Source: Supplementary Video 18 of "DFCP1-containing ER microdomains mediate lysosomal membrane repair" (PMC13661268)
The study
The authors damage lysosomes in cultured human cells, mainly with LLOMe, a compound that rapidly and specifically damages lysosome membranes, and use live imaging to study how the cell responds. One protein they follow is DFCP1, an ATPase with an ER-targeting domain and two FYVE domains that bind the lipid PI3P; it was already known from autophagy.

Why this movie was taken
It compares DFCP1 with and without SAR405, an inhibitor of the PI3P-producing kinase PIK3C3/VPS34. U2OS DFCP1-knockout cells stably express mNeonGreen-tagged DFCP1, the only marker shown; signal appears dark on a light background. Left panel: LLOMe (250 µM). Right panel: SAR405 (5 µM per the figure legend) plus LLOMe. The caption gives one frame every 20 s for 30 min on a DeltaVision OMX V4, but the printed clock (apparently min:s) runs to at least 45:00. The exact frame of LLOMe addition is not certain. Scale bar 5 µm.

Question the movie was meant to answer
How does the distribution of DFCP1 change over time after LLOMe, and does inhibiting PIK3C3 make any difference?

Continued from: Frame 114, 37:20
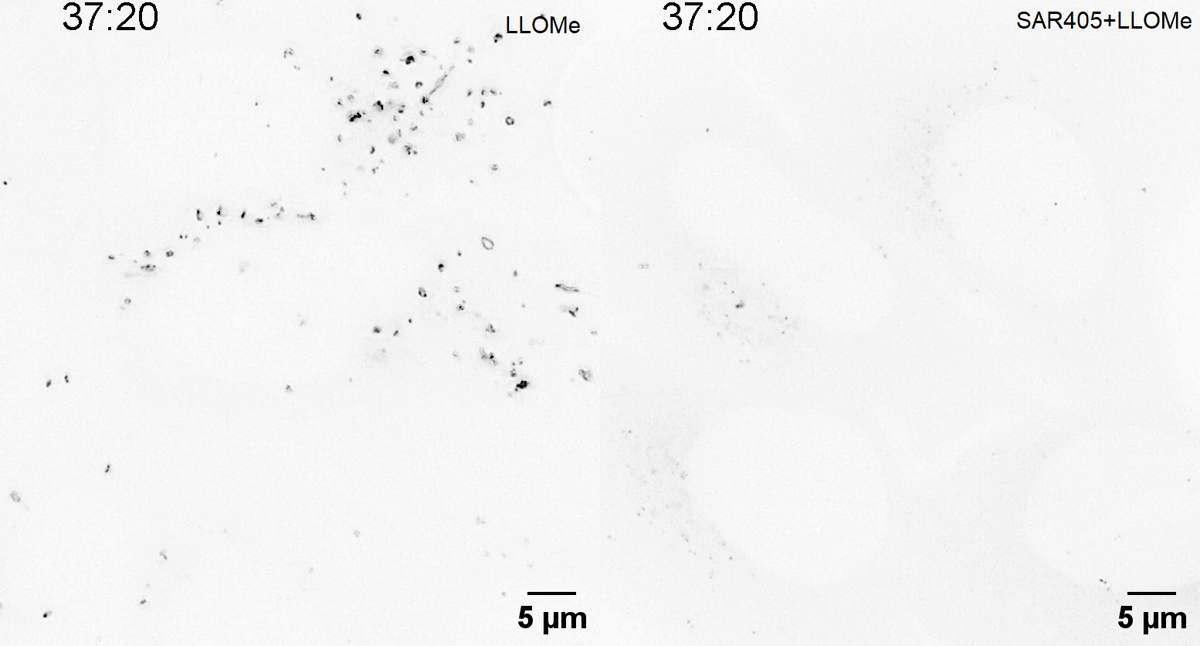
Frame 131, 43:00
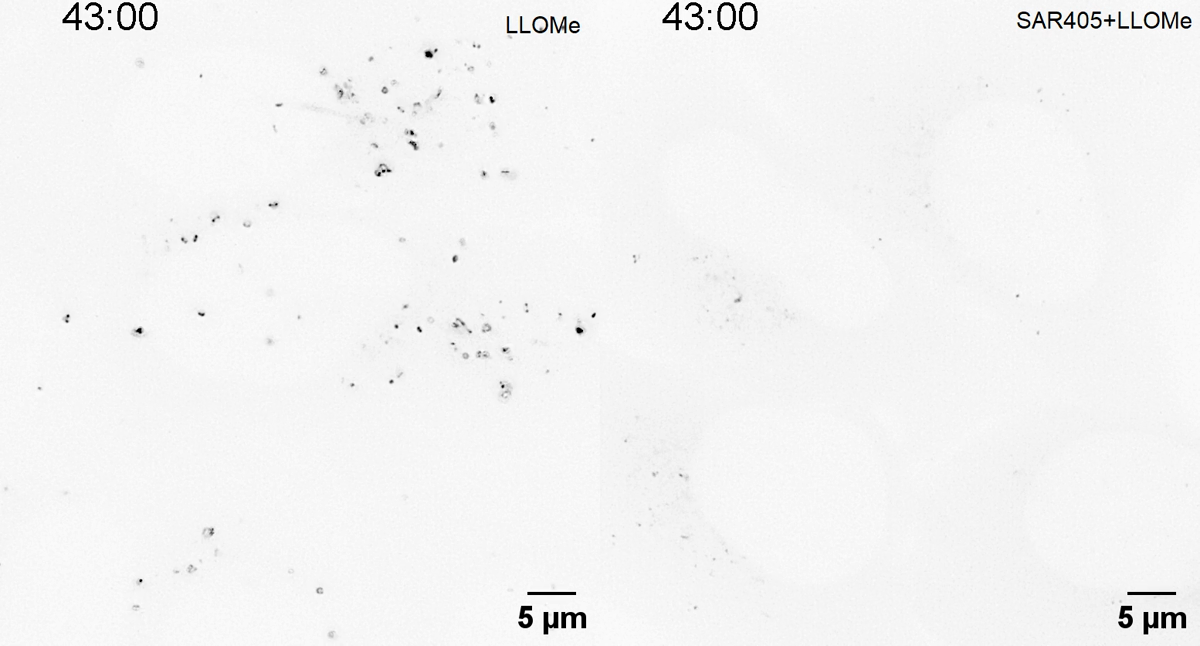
DFCP1 is still cycling on and off membranes in the uninhibited cells 39 minutes after the card, but bright sites have fallen by about a fifth and their total signal by about a third since 37:20. The row above the middle nucleus thins most, from about a dozen spots to a handful, and the upper group loses several bright sites. Because DFCP1 still gathers strongly elsewhere, this looks like slow decline rather than an end to the response; bleaching may add to the loss of signal.

At the lower right of the middle nucleus, a compact cluster becomes multi-lobed, then a thick, uneven ring by 41:00, and is mostly pale by 43:00. This is another lifetime of about five minutes, suggesting that local PI3P is limited in time even late in the response. The clean ring near that nucleus shrinks by 38:20 and loses its shape by 39:20, as a closing omegasome would, though a vesicle could also move away. At the end of the row, a double-edged DFCP1 line extends to about 4 µm by 38:20, then condenses to a spot by 39:00, as a retracting tubule or ER strand would. A faint line shows left of the upper group at 43:00.

With SAR405, DFCP1 shows only tiny perinuclear dots and the one steady site after 38 minutes, so delay is an unlikely explanation.

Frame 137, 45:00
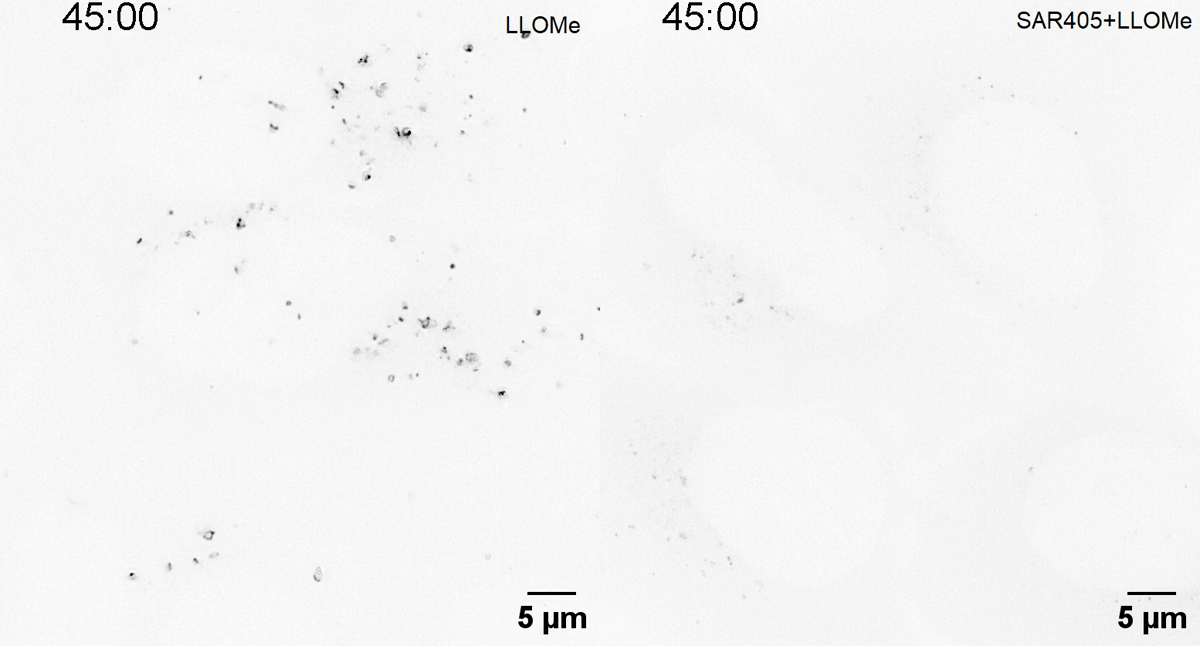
DFCP1 is still being recruited and released in the uninhibited cells 41 minutes after their card, but release keeps a slight lead: bright sites and their total signal drop a little further in these two minutes. In the upper group, two adjacent spots build into a bright, lobed cluster by 44:00 that persists to 45:00, while a strong neighbouring cluster loses most of its DFCP1 within about 40 s. Lower right of the middle nucleus, another site brightens by 44:20 and opens into a paler, multi-lobed ring by 45:00. In the row above that nucleus, a ring becomes a compact, lobed site as neighbours fade. The faint line left of the upper group is lost, leaving short spots.

Local PI3P is therefore probably still being made and removed, perhaps because damage continues, though less than at 37:20. Bleaching may explain part of the dimming, and lysosome repair cannot be read from DFCP1 alone.

With SAR405, DFCP1 remains in tiny perinuclear dots and its one steady site 40 minutes after the card. Abundant, cycling recruitment thus appears to require VPS34 activity, although a stable exception survives the inhibitor and comparable lysosome damage was not measured here.

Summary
DFCP1 can sit on ER membrane and binds PI3P through its FYVE domains, so it gathers where VPS34 makes that lipid. In uninhibited cells it first occupied about twenty short-lived puncta, probably basal omegasomes. The LLOMe card came at about 04:00. Baseline turnover continued to about 07:40, then sites increased from 08:00, more than doubled by 09:20 and numbered about five times the baseline at the 13–17 min plateau. This four-minute delay fits LLOMe uptake, processing by cathepsin C and subsequent PI3P production.

The response then became sustained cycling. Sites often passed from spot to ring to loss, with some reversals, while others assembled nearby. Multi-lobed clusters lasted about four to five minutes, and thin DFCP1 lines appeared intermittently. One ring grew to about 4 µm over nine minutes and collapsed within about a minute. Signal fell sharply at 17–18 min, partly recovered, and declined again after about 38 min, but recruitment continued at 45:00.

With SAR405 (card after 05:00), DFCP1 kept to weak perinuclear patches and tiny dots, with a single strong, steady site from about 17:00. No second marker identifies the rings here. In the paper's companion movies, DFCP1 bars and rings lie on a LAMP1-marked vesicle and along SEC61β-marked ER wrapped round a vesicle, so ER around damaged lysosomes is the likeliest reading for many of them; omegasomes remain possible.

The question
After LLOMe, DFCP1 moves from a diffuse pool with few puncta to many bright spots, rings and clusters, which turn over for at least 41 minutes. SAR405 largely prevents this, cutting the signal in sites roughly ten- to twenty-fold from 10 minutes on. The movie answers clearly at the level of distribution: compare 00:00 and 05:00 (baseline) with 15:00, 24:40 and 45:00. It answers mechanism only partly. Dependence on VPS34-made PI3P is the best reading, but PI3P and lysosome damage were not imaged, there is no SAR405 washout, and each condition is one field of a few cells. The companion movie of the same cells in LLOMe shows a similar rise, peak and partial decline.

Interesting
1. Large clusters repeatedly lost DFCP1 after about five minutes (13:40, 22:40, 27:00, 43:00). Omegasomes in starved U2OS cells last about as long, 330 s on average (PMC10329651), so a common limit such as PI3P turnover or DFCP1-driven constriction is possible. Moderately sure of the timing, though movement in depth could contribute. Test: volumetric imaging with a PI3P probe and LAMP1, with and without myotubularin depletion.

2. DFCP1 lines up to at least 10 µm long appeared and then retracted or gave way to spots (08:00, 24:40, 27:00, 36:00–38:20). Some were double-edged. They could be lysosomal tubules or stretched ER. Confident that the lines exist, unsure of their identity. Test: co-image LAMP1 and an ER marker, and compare ATPase-mutant DFCP1.

3. Some DFCP1 recruitment survived SAR405. One site below the elongated nucleus appeared at 16:40, matched a typical uninhibited site by 18:00 and stayed in place to 45:00, and a dot by another nucleus opened into a ring at 15:00. Sure of both events, but they are rare; residual PI3P, another source of it or a PI3P-independent deposit could explain them. The steadiness of the first suggests that release was also altered. Test: higher SAR405 doses or VPS34 depletion, with a PI3P probe and LAMP1. The diffuse pool faded by about half or less in both conditions by 15:00, so it gives no clear evidence of depletion by recruitment.

